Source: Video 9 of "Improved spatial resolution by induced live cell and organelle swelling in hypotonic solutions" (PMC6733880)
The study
The authors expose live cultured mammalian cells to hypotonic solutions, mainly deionised water, and use fluorescent marker proteins to examine the cells and their organelles before, during and after the treatment.

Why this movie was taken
It follows two organelles in one live, transiently transfected COS-7 cell. GFP-Mito labels the mitochondrial matrix (green in the merge) and ssRFP-KDEL labels the lumen of the endoplasmic reticulum, ER (red in the merge). Panels, left to right: mitochondria in grey, ER in grey, merge. Each frame is a maximum intensity projection of a spinning disk confocal stack (63x oil objective, 0.5 µm between planes). The 0 min frame is in culture medium; frames at 1-3 min are in deionised water; frames from 5 to 30 min are after the water was replaced by culture medium. The clock is printed at top left; 14 frames cover 30 min, and the interval between frames may not be constant. Scale bar 10 µm.

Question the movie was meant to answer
What, if anything, happens to the form and size of the mitochondria and the ER in deionised water, and what do they look like once the cell is back in culture medium?

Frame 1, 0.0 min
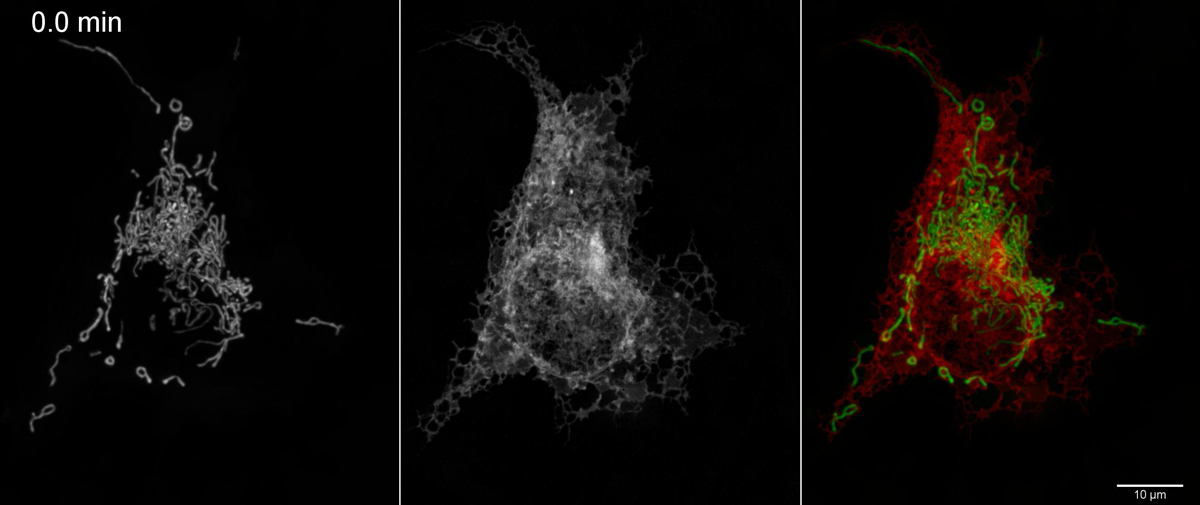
This COS-7 cell is in isotonic medium, with both organelles in their extended, resting forms. The ER is one continuous membrane compartment, and ssRFP-KDEL in its lumen traces the nuclear envelope as a rim around the nucleus, a dense perinuclear mass, and thin tubules joined at three-way junctions into open polygons in the flat periphery, with a few sheet-like patches among them. In other cells, reticulons and related proteins curve these tubules, atlastins fuse them, and microtubules spread them outward. The brighter patch beside the nucleus is probably thicker or more crowded ER, since the projection sums up depth only by its brightest plane.

GFP-Mito in the matrix shows slender, mostly tubular mitochondria, crowded on one side of the nucleus, with single ones reaching into the cell's processes. A few are closed into loops or small rings, so ring shapes exist before any osmotic stress.

Deionised water will remove nearly all external solute, so water should enter across the plasma membrane and dilute the cytosol. The test is whether these membrane-bound compartments then swell, and whether they keep their continuity: tubules can hold little volume for their membrane area, so taking up water would favour rounder shapes. This frame is the baseline for judging recovery.

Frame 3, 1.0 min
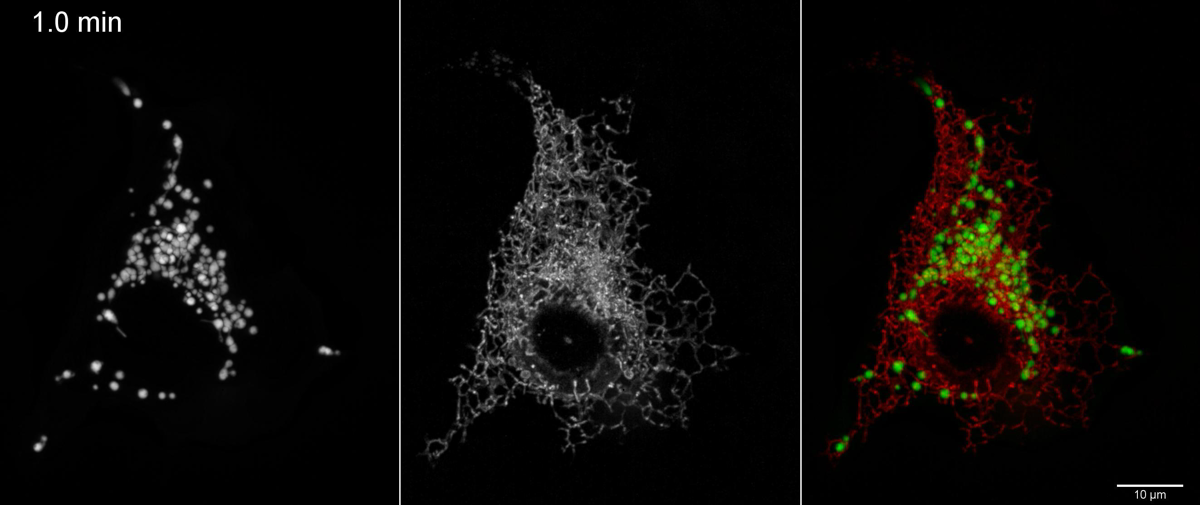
The mitochondria have swollen and rounded within a minute. Only some had thickened or beaded at 0.5 min, yet now nearly all are spheres, mostly about 0.7-1.3 µm across, still lying along the former tracks. Water probably entered the matrix through the inner membrane. GFP-Mito stays inside the spheres, so the inner membrane has not broadly ruptured. Isolated mitochondria show how they round. Near the tip of one process, a tubule about 9 µm long has gathered into one sphere with a small bud; in the side lobe, another has become a short row of touching beads; in the long process, the matrix has drained from a long tubule into a bulb. A tubule can therefore round up largely whole, although the crowded centre cannot be followed. In N2a cells from the same study, an outer-membrane marker forms a wider shell around each matrix sphere, so GFP-Mito probably does not show the organelle's full width.

The ER responds differently: its sheet-like patches largely disappear, leaving sharper, beaded tubules, while many peripheral polygons remain joined. In one thin process the lumenal marker appears as separate dots, suggesting local fragmentation, or beading with links too thin to see.

The nuclear rim is lost and the area over the nucleus is dark. Mitochondria that overlapped the nucleus faded at 0.5 min and are gone too, so the swelling cell has probably carried this whole level outside the imaged stack; local breakdown of the envelope is less likely but possible.

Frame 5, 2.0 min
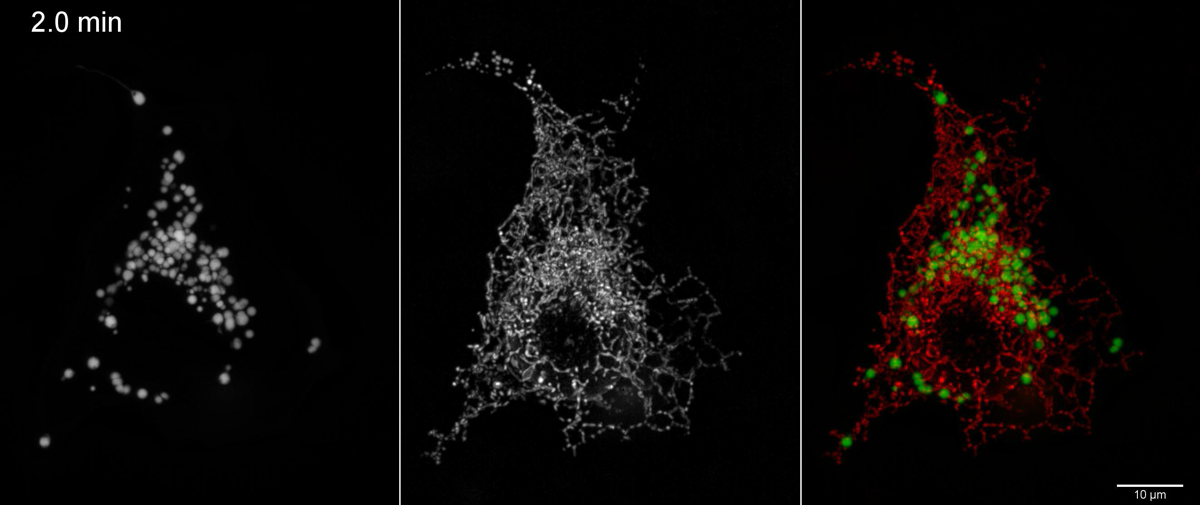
The ER lumen is now changing from a beaded network into rows of small, separate-looking spheres, lagging behind the mitochondria, which had mostly rounded by 1 min. In the thin process, the dots of ssRFP-KDEL have become larger, well-separated spheres. Many peripheral polygons are now dotted outlines, though some tubule stretches remain joined. Beads are also coarser around the nucleus, where the smooth haze still present at 1 min has gone. Because the beads keep the old network layout, the lumenal contents probably collect into swellings in place as water enters and membrane tension favours spheres. Separate spots of a lumenal marker need not be separate vesicles: in a U-2 OS cell from the same study, about 2 min into water, the ER membrane marker CD3δ-GFP still traced a joined network while ssRFP-KDEL already looked broken. Narrow tubules holding little marker may join the beads here too; photobleaching would test lumenal continuity.

The mitochondria swell further but more slowly: several spheres are larger, the largest now about 1.7 µm, and remaining short tails have rounded up. Near the process tip, the bud has been taken into its sphere. The bulb in the long process keeps a faint thread of GFP-Mito along the tubule's former path, so a narrow matrix tubule survives outside it.

Fine ER dots now cross the previously dark nuclear area, probably ER beneath or above the nucleus, but the nuclear rim has not returned.

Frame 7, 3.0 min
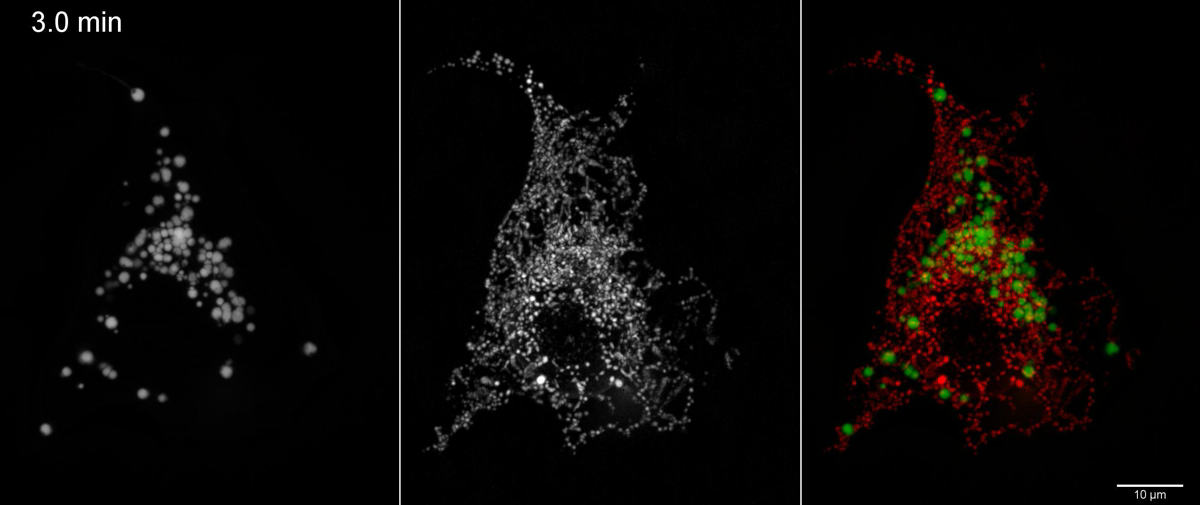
The ER lumen completes most of its conversion from tubules to spheres, and the change now spans the cell. Stretches still linked at 2 min break up progressively, leaving discrete-looking ssRFP-KDEL spheres almost everywhere, typically about 0.5 µm across, near the resolution limit; short tubules persist among the mitochondria and in patches of the periphery. Rows of spheres still outline some old polygons, which favours beading in place over collapse and reassembly. The sharply bright spheres imply that the membranes hold the lumenal marker, without widespread leakage into the cytosol, but not that each sphere is sealed off: in the U-2 OS cell, thin membrane tubules still joined many marker-filled blobs after about 3 min in water. Spheres around the nucleus have grown, and a few beside it are now much larger, through further water uptake, merging, or both.

The mitochondria, already round, change little; the typical isolated sphere is now about 1.2 µm across. The two-lobed one in the side lobe becomes a single sphere, and a short row near the nucleus resolves into fewer spheres. Connected swellings are probably merging under membrane tension, although true fusion or overlap in projection would look similar. The side-lobe mitochondrion, a tubule about 10 µm long at rest, has thus become one sphere about 1.6 µm across. By estimate that sphere needs no more surface than the tubule had, so unfolded cristae need not have supplied membrane.

The nuclear rim remains absent.

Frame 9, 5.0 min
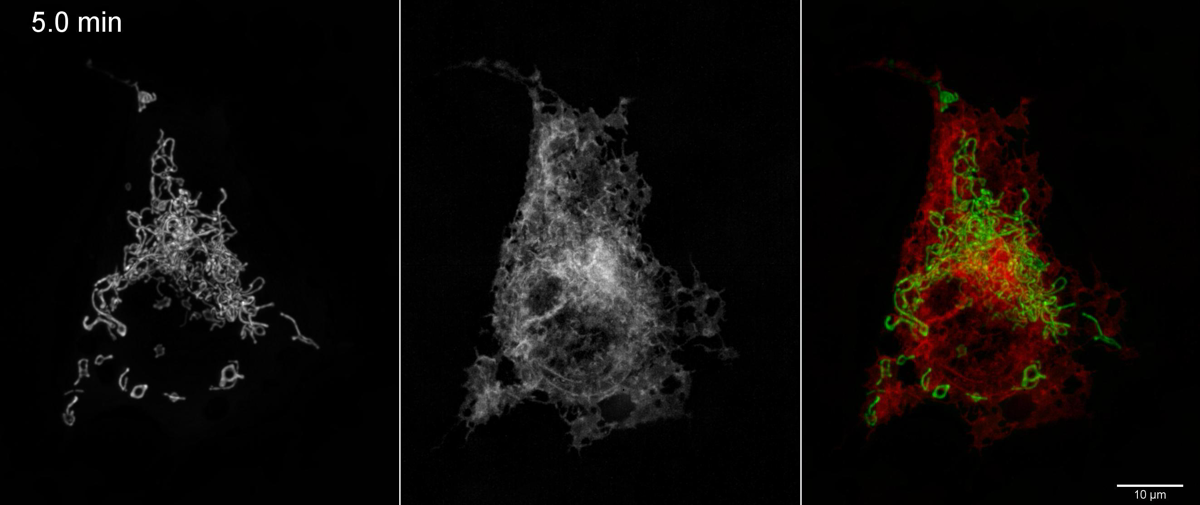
Back in culture medium, both organelles return from spheres to extended shapes. At 3.5 min they were still rounded, so most of the recovery took at most 1.5 min. Medium is now probably hypertonic to the diluted cell, so water leaves each compartment and the excess membrane favours tubules and sheets.

Mitochondria become slender tubules, many looped or curled. Several isolated spheres give way to a single ring, tangle or branched thread in place, so one sphere can hold a whole tubule's membrane and need not fuse with others to elongate. In the crowded centre, fusion remains possible. Mitochondria again overlap the nucleus.

ssRFP-KDEL again fills a network with joined tubules, and the bright spheres are gone. Either ER vesicles fused again, perhaps through atlastins, or unseen membrane links had persisted. The speed fits persisting links, though it does not prove them: in neurons, ER fission confirmed by photobleaching was seen to reverse about 20 min after the stimulus was blocked (PMC2668765). Recovery is not exact: the ER has more sheet-like patches than at baseline, perhaps from overshooting water loss.

Curved ER lines now border the nucleus, possibly a folded nuclear envelope. Round, vacuole-like spaces have also formed. One about 4.4 µm across lies beside the nucleus where ER spheres stood at 3.5 min, and smaller ones lie near the cell margin; they exclude the faint cytosolic GFP haze as well as mitochondria. In U-2 OS cells from the same study, such spaces appear within about 30 s of the return to medium, so they are probably part of the response to shrinkage.

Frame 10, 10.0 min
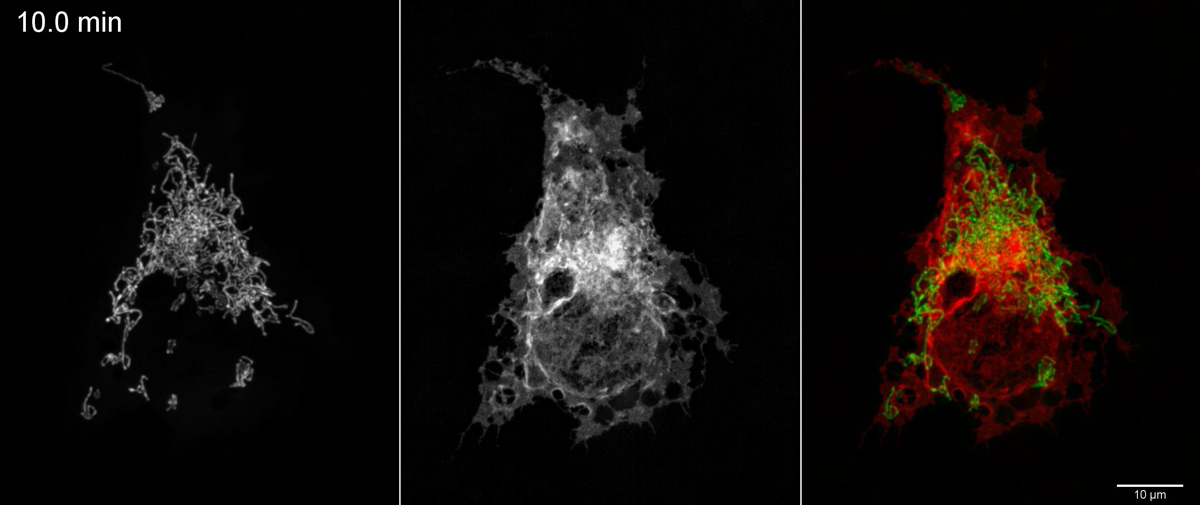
The ER is joined across the cell but has not regained its resting form: over these five minutes it shifts further from tubules to sheets. Much of the fine peripheral network at 5 min is now broad, even ssRFP-KDEL areas pierced by rounded gaps, with tubules left at some edges. Because the shift continues well after the fast recovery, overshooting water loss alone explains it less well; microtubules or curvature proteins such as reticulons may still be disturbed. Dense tubules too fine to resolve could also look like sheets. ssRFP-KDEL beside the nucleus is now brighter than before the treatment, perhaps because ER has gathered there or more marker has accumulated.

The nuclear envelope again outlines much of the nucleus, so the earlier loss was reversible. Beside it, the largest vacuole-like space keeps its size but has become sharply bordered by ER, and smaller spaces persist near the margin. In other cells, such vacuoles are reported to form from plasma membrane infolding as swollen cells shrink; no membrane marker tests that here.

Mitochondria stay tubular, and several loops open or become small tangles. In the long process, the thin thread that had persisted through swelling and was patchy at 5 min becomes brighter and more even, so matrix is probably refilling an existing narrow tubule from the compact cluster rather than a new one growing out.

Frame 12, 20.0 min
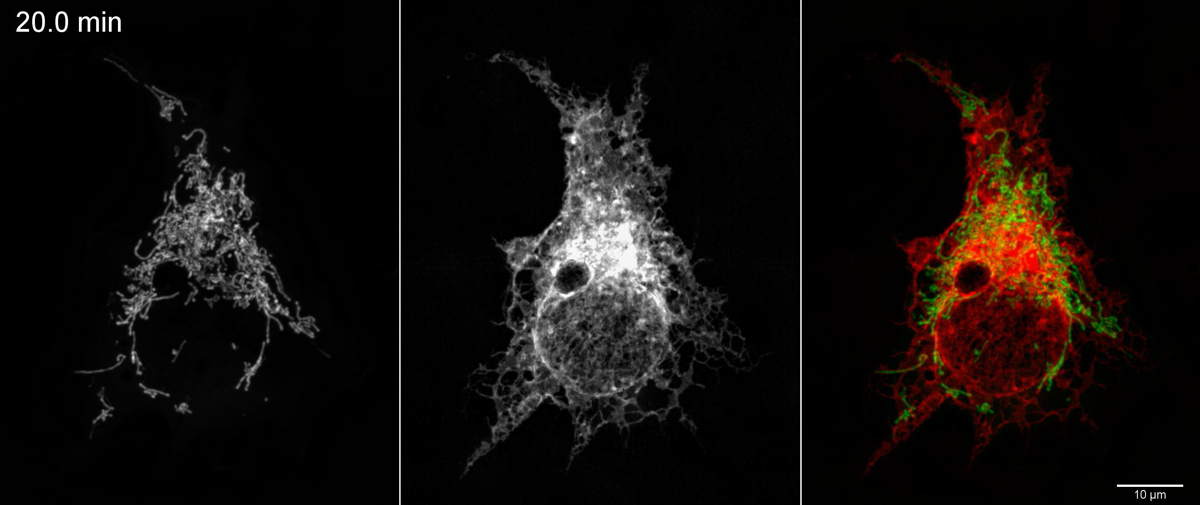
The ER rebuilds its tubular periphery, so the sheet-rich form was a transient stage of recovery. By 15 min the broad ssRFP-KDEL sheets have become smaller and more open. By 20 min fine tubules with three-way junctions outline polygons again, most clearly beside the nucleus, while some patches remain. Sheets probably open as holes form and widen, leaving strips that reticulons curve into tubules and microtubules draw outward. This takes about ten minutes, far slower than the osmotic recovery, which fits active remodelling better than water movement. ssRFP-KDEL beside the nucleus has brightened further beyond its resting level, so the ER has not simply returned to its starting distribution, unless the marker itself has increased.

The nuclear envelope smooths into a nearly complete, round rim. The largest vacuole-like space deforms and rounds again and is only slightly smaller, about 4.2 µm across. Of the smaller spaces, one of about 1.6 µm stays sharply dark while others fade, so clearing has begun unevenly.

Peripheral mitochondria partly uncoil: a tangle beside the nucleus stretches along its edge, the cluster in the long process opens into several strands, and a straight GFP-Mito thread extends into the opposite margin. Returning microtubule transport could pull them out, though this movie does not label microtubules.

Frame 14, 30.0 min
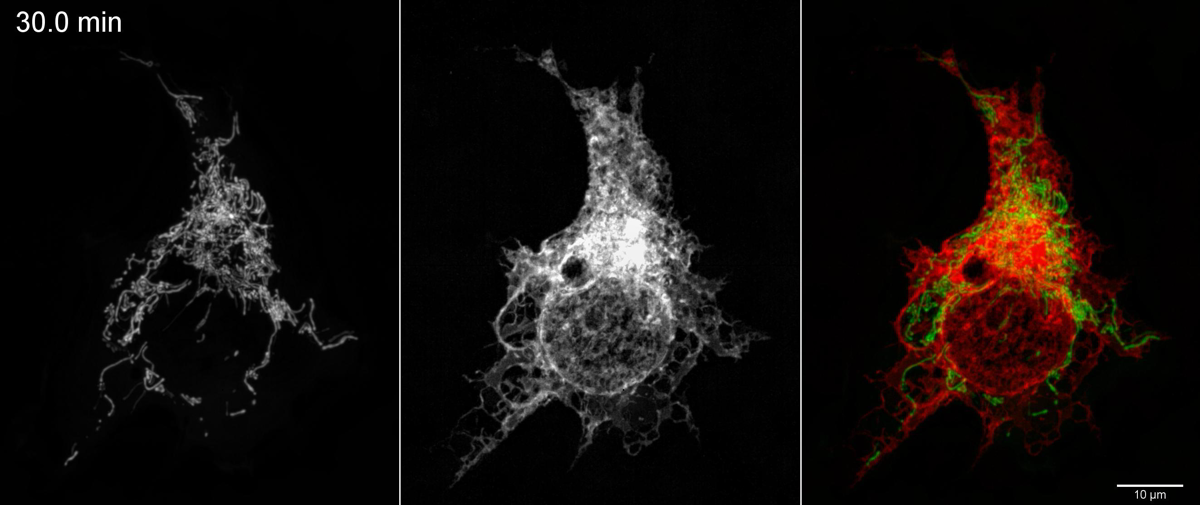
Both organelles now hold their extended forms, and the cell has moved from osmotic recovery to ordinary remodelling. The mitochondria keep uncoiling and spreading: longer GFP-Mito threads reach into the margin beside the nucleus and down the opposite process, and one cluster occupies the lobe next to the vacuole-like space. Motor transport along microtubules probably draws them out, with fusion possibly adding length.

The ER remains a joined network, with fine tubules extending into a formerly ER-poor gap in that lobe, beside a thick curved ER strand. Polygons persist, but small ssRFP-KDEL sheets remain or reappear near the margins, so tubules and sheets continue to interconvert. The nuclear rim stays round. The ER beside the nucleus is still brighter than at rest.

The largest vacuole-like space shrinks from about 4.2 to 3.0 µm across in these ten minutes, while the one small space that remains nearby keeps its size, about 1.7 µm. The large one may be losing fluid or membrane.

Thus swelling and beading of the ER were largely reversible within 30 min. The cell regained organelle form without restoring the exact original layout; these markers do not test function.

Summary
The ER and mitochondria are closed, membrane-rich compartments that act as osmometers: they round up when water enters and can extend again when it leaves. At 0 min this COS-7 cell held tubular mitochondria and a joined ER network with a nuclear rim. In deionised water, nearly all mitochondria became spheres by 1 min, and isolated tubules 9-10 µm long ended as single spheres. The ER lumen lagged, beading at 1 min, forming rows of dots at 2 min, and looking largely vesicular by 3 min. Both lumenal markers stayed concentrated, so their membranes probably held.

After the return to medium, the organelles were still round at 3.5 min, but by 5 min the mitochondria were thin, looped tubules, the ER was a joined network, and several vacuole-like spaces had appeared. A slower phase followed. The ER spread into sheets by 10 min and reopened into tubules and polygons by 20 min, brightening beside the nucleus, while mitochondria uncoiled and spread until 30 min. Water movement probably drove the fast phase, and active remodelling, likely involving microtubules and ER-shaping proteins, the slow one.

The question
The movie answers the question clearly for form in this one cell. In deionised water, tubular mitochondria became spheres mostly about 0.7-1.7 µm across (1-3 min), and the ER lumen became separate-looking spheres, typically about 0.5 µm across and larger near the nucleus (2-3 min). Back in medium, both regained extended forms by 5 min. The ER passed through a sheet-rich stage at 10 min, and by 30 min both resembled baseline in form without its exact layout.

The answer is partial for size and continuity. Widths clearly increased, but projections do not give volumes, the tubules and small ER spheres are near the resolution limit, and GFP-Mito shows only the matrix. Whether the ER truly fragmented is open: in a U-2 OS cell from the same study, a membrane marker still showed a joined network when ssRFP-KDEL looked broken. Generality, organelle function and cell survival beyond 30 min were not tested.

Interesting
Isolated mitochondrial spheres became single rings or tangles in place by 5 min. One sphere may store a whole tubule's membrane, so recovery need not require fusion. In the long process, a thin matrix thread outlasted the swelling and refilled by 10 min. I am fairly confident for isolated spheres, not for the crowded centre. Tests: frequent imaging through recovery in mitofusin- or OPA1-deficient cells, with matrix photoactivation to detect mixing.

The ER formed broad sheets at 10 min, then tubules by 20 min. A joined network may return before curvature and microtubule pulling do. I am moderately sure of the sheets, since dense unresolved tubules can mimic them, and unsure of the cause. Tests: super-resolution imaging with a membrane marker, labelled microtubules, nocodazole, and reticulon or atlastin depletion.

Several round spaces excluded both markers and the cytosolic haze from 5 min. The largest, beside the nucleus, shrank from about 4.4 to 3.0 µm by 30 min, mostly after 20 min. They may be vacuoles made from plasma membrane infolded as the swollen cell shrank, with fluid or membrane later removed. I am fairly sure that they are vacuoles, since similar spaces appear in U-2 OS cells of the same study just after the return to medium, but their origin is a guess. Test: a membrane label plus extracellular dye during medium return.

